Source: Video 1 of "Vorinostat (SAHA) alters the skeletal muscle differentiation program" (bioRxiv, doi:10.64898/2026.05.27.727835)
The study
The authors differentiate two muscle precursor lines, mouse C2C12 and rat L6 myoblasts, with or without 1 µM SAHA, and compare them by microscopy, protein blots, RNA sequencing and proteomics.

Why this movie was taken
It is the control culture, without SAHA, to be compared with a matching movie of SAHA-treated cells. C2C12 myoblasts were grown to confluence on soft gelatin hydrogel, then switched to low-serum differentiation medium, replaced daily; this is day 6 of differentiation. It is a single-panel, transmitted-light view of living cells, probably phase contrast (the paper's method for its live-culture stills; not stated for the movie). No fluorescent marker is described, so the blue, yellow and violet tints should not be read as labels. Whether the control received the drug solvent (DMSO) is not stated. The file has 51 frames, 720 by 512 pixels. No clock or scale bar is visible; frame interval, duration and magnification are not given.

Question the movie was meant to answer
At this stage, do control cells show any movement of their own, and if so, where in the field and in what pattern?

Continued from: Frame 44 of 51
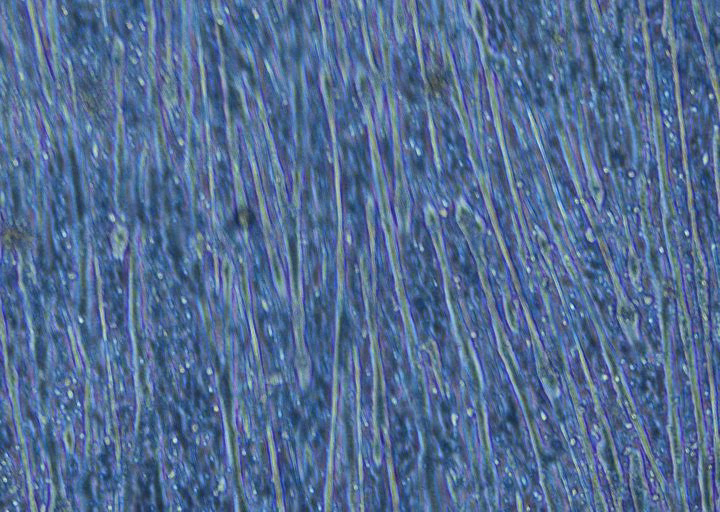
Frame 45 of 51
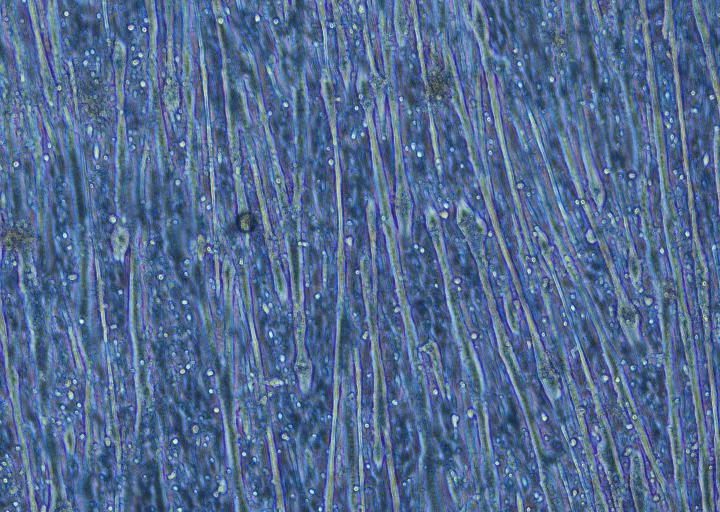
The contracted myotubes have lengthened again, so the fourth event is also a brief twitch and has not become a sustained contracture. The dark round body moves back along the tube axis, opposite to its pull at frame 44, and is already at its rest position. The paired blunt ends return by a little over half as much and the slanting group's far part by about a quarter. Recoil therefore has the same regional gradient as the pull, as expected if one active region stretches the gel and attached neighbours, which then spring back.

Calcium is probably returning to the sarcoplasmic reticulum through SERCA, letting cross-bridges detach while elastic recoil restores length. The streaked bodies have become round, as expected once movement stops. Recovery took one interval here, as in the two small twitches, against two in the strong one; a larger pull may take longer to release, though coarse sampling could also produce the difference. Repetition of both phases strengthens the case for spontaneous, reversible contraction, but still does not identify which tubes fire.

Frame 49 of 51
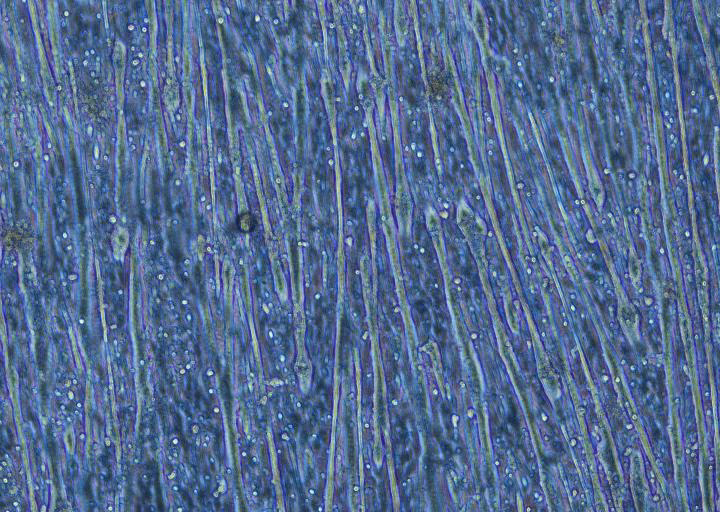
The myotubes remain at rest through frame 49, so the fourth twitch has fully relaxed. The dark round body, the oval cell body and the debris clump at the sheet's edge keep the places they held at frame 45, and the club-ended tube and paired blunt ends show no further lengthening, rebound or new draw-in.

Recovery was therefore complete by frame 45, with no follow-up twitch in the next four frames, unlike the pair that began two frames apart at 19 and 21. The source does not always fire in close pairs. The tubes have probably repolarised with calcium back in store, and the gel and attachments again hold without visible slippage after four pulls of different size. The movie so far supports infrequent, irregular and reversible twitching from one region, with the firing tubes still unidentified.

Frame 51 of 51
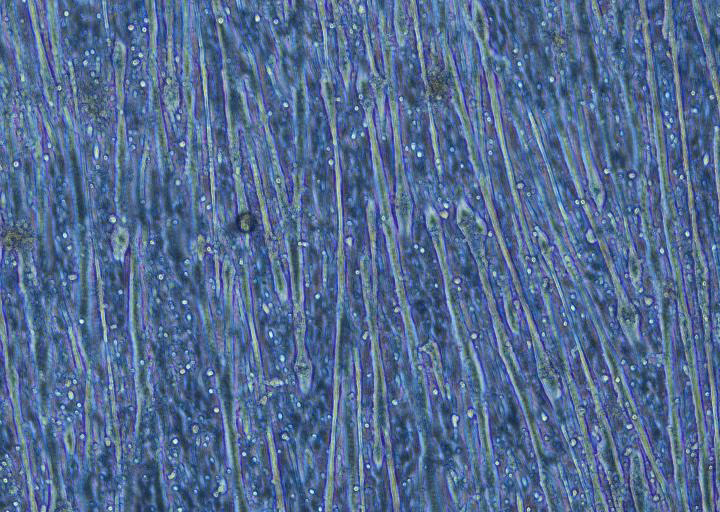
The myotubes end the recording at rest. The paired blunt ends, the club-ended tube and the dark round body keep their places through frame 51, with no new draw-in and no late slippage after the last twitch.

The control sheet therefore does move on its own, in four brief twitches beginning at frames 19, 21, 28 and 44: one strong, one intermediate and two slight. All pull the left and central sheet the same way along the tube axis, most strongly in a narrow band of central tubes, and fade toward the slanting group. The return to rest implies reversible shortening, probably spontaneous depolarisation and calcium release followed by SERCA reuptake and recoil of the gel. The shared pattern favours one recurrent source near or beyond the edge where those tubes leave the view, perhaps a few tubes or a coupled group, while many visible tubes may only be towed. Calcium or voltage imaging would be needed to tell firing tubes from towed ones. The gaps of two, seven and sixteen frames look irregular, but four events in one field, without a known frame interval, give no reliable baseline rate for comparison with SAHA-treated cells.

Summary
By day six, these C2C12 cells have fused into a sheet of long, nearly parallel myotubes, with thinner, probably unfused cells between them. The sheet rested through frame 18. A slight pull along the tube axis came at frame 19 and was gone by frame 20. At frame 21 a pull roughly ten times larger drew the central tubes by more than the width of a tube's shaft; they lengthened over frames 22 and 23 and were still by frame 25. A second slight pull came at frame 28 and one of intermediate size at frame 44, each recovered one frame later. Frames 25, 40 and 51 show the tubes back in closely matching positions.

In other work, such twitches follow membrane depolarisation: calcium leaves the sarcoplasmic reticulum, binds troponin and lets myosin pull on actin; SERCA then returns it to store (PMC12815910). That probably happened here, with gel and attachments helping recoil, but neither calcium nor voltage was recorded. The frame interval is unknown, so these times cannot be given in seconds.

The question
Yes, the control cells move, apparently on their own. Four brief, reversible twitches begin at frames 19, 21, 28 and 44, separated by rest. All pull the sheet in the same direction along the tubes. The pull is strongest in a narrow band of central tubes, grows in most of them toward the end that leaves the view, and weakens through the paired blunt ends; the far slanting group moves about a third as far as the central tubes in the strongest twitch and hardly at all in the slight ones. That gradient argues against a stage jolt, although an unreported stimulus cannot be excluded.

The movie answers clearly whether and where movement occurs, but only partly in what pattern. Gaps of two, seven and sixteen frames look irregular, yet four events give no reliable rate, and firing tubes cannot be separated from towed ones. The matching SAHA clip shows no comparable field-wide pull, only slight local movement, but one short clip of each cannot establish a drug effect.

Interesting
First, all four twitches pulled the same region in the same direction. One tube or coupled group may act as a recurrent source, probably near or beyond the edge of view. I am fairly confident of the shared source, but not of coupling. Wide-field calcium imaging would locate it; gap-junction blockers, or cutting between tubes, would test how the movement spreads.

Second, the twitches differed at least tenfold in size while keeping nearly the same layout, and after each one the cells returned to their earlier positions without visible slippage. The size may reflect how many tubes joined in, how fully they were activated, or when the camera sampled them; faster imaging would separate these. The clean return suggests that attachments and gel store and return strain elastically; beads in the gel would map that deformation, and changing gel stiffness or partly blocking integrins would test the contribution of each.

Third, the sheet spent most of the recording at rest, so a rare trigger may limit activity more than weak machinery does. This is tentative, and may not hold for the slanting group. In other work, C2C12 tubes under conventional culture hardly contract spontaneously (PMC4650824), and on soft gelatin strong spontaneous contractions were noted after about ten days (PMC7411013), so day six may catch the start of this activity. Field stimulation with calcium imaging would show which quiet tubes can contract; tetrodotoxin would test whether spontaneous twitches need sodium-channel action potentials.

